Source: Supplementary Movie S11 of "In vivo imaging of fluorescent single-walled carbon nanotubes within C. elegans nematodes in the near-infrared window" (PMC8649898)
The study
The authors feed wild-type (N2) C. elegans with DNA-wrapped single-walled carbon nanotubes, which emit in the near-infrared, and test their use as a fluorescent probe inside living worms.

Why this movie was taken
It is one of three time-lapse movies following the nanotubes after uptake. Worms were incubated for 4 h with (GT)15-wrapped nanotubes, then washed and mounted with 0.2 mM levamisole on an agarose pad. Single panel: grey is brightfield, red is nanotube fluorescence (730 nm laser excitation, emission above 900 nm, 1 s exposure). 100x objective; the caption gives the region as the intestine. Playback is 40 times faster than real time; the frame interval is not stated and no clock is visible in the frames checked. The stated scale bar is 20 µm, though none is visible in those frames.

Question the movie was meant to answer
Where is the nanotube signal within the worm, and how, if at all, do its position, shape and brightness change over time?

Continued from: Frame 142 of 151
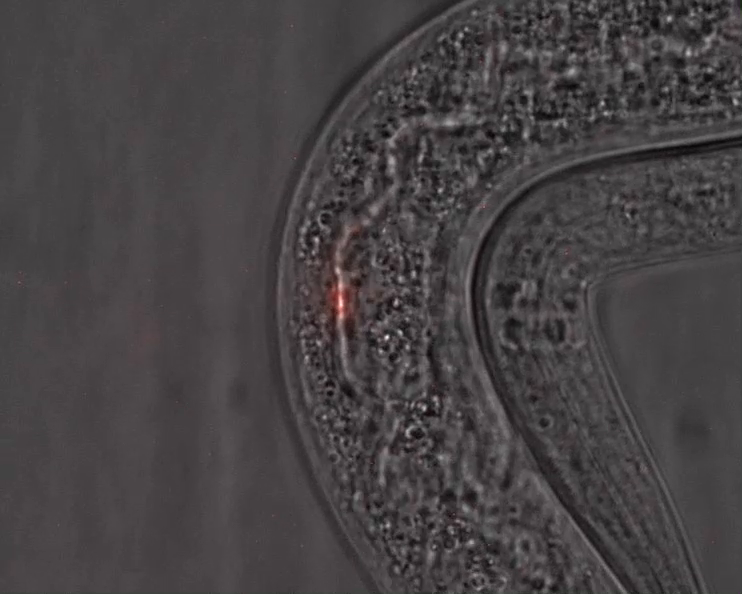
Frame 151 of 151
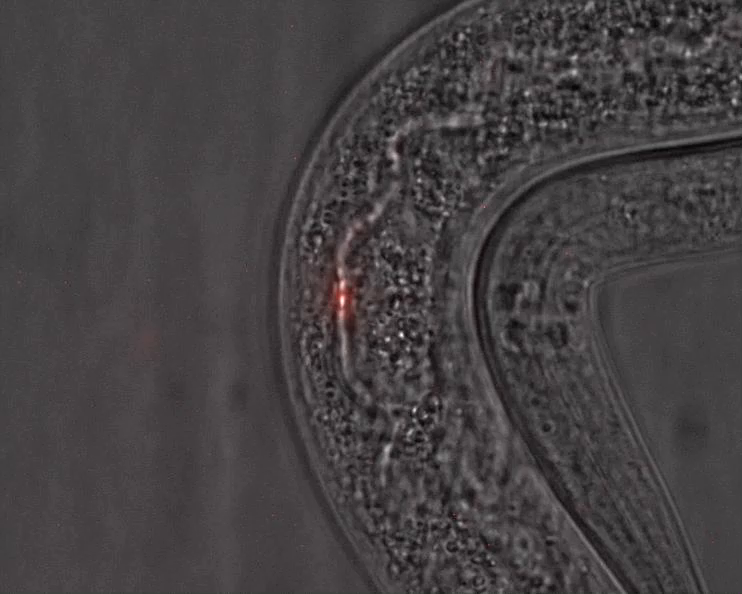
The gut rolls once more, bringing much of its lumen into focus while the nanotube plug stays lodged. The hooked link on the bend side becomes a smooth, continuous tube to the kink, the ring-like granule beside it fades, and inner-side granules change pattern. The oblique strip beyond the plug sharpens too, so this is not simple see-sawing: the segment is probably levelling or shifting in depth as a whole.

With so much lumen visible, nanotube fluorescence is still strongest in the same core, now a short streak that regains a little intensity, with fainter signal along the bend-side tube. Over the whole movie the core has drawn away from the kinked lumen, while the pale spot that once lay well beyond it has come to lie within it. These slow changes suggest that the gut is stretched on one side of the plug and shortened on the other, or that plug and pale material have slipped slightly relative to each other. Neither amounts to sustained transit, expulsion or clear cytoplasmic uptake. A luminal deposit fits best, but nanotubes adhering to the microvilli or held just beneath them remain possible.

The outer body wall still slips slightly toward the bend, while the tapered part has almost stopped.

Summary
The worm's intestine is a tube of granule-filled epithelial cells around a narrow, winding lumen. Swallowed (GT)15-nanotubes lie along it, concentrated in one compact plug with fainter traces nearby. No clock is shown. The companion movie S10 advances about 1.45 s per frame; the same spacing would make this movie about 3.6 min, long enough for about four normal defecation cycles (45-50 s each, PMC2409367). None was visible. Distances below use S10's scale and are approximate. Gut and plug crept about 5 µm away from the bend by frame 61, with a partial reversal between about frames 29 and 41, then swung back and forth with little net drift. The outer body wall was not still: bright spots in it slid about 10 µm the other way, toward the bend, mostly after frame 61. The tapered part, probably a head, slid about 13 µm toward its tip as a whole, fastest around frames 20-45, and its inner bend sharpened into a kink. Levamisole activates body-wall muscle receptors and causes spastic paralysis (PMC5931475); slowly changing muscle tone or internal pressure probably drove these slides.

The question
The movie answers this partly. The nanotube signal follows the intestinal lumen throughout, strongest in one core, and does not follow the displaced granules. Its position shifts mainly during frames 1-61, largely with the gut. Relative to other landmarks there is a slow net change: the core draws away from the kinked lumen (about 19 to 25 µm), while a pale luminal spot that began about 6 µm beyond it comes to overlap it by about frame 121. This is uneven stretching and shortening of the gut, a slight slip of contents, or both, but not sustained transit. Its shape changes from a compact spot to a streak about 1.5 times as long by the end (longer at 93, shorter at 105, longest from about 137). Its brightness rises by about a third to frame 52, steps up again at frames 108-112 and then falls; the brightest point dims by about a quarter between 132 and 142. Focus changes and display processing prevent reading this as gain or loss of nanotubes. The movie cannot separate free luminal material from nanotubes adhering to microvilli or held just beneath them.

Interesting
First, gut and body wall slide in opposite directions within one body, and the head-like part slides tipward. One animal slowly lengthening or advancing along its own track could do this, but the field does not show whether the parts are connected. The sliding is clear, the cause a guess. Comparing levamisole with bead immobilisation, while imaging muscle calcium and a cuticle marker, would test it.

Second, the plug stays lodged while other visible lumen stays faint. In S10, a bright nanotube patch shifts through a wide lumen within 77 s, so contents can move in this preparation. Here nanotubes may aggregate, adhere to the apical surface, or simply be pinched in a narrow lumen. Retention is fairly certain, its cause unknown. Apical ERM-1 and lysosomal markers imaged in three dimensions, then a food chase after levamisole washout, could separate these.

Third, the lumen near the bend is sharply kinked early (frames 1, 29) and smoother by 151, as its distance from the plug grows. Body contraction may buckle the gut, which then straightens. Confidence is moderate to low, because rolling through focus could also smooth its appearance. Z-stacks of a labelled lumen, measuring path length and body length together, would decide.

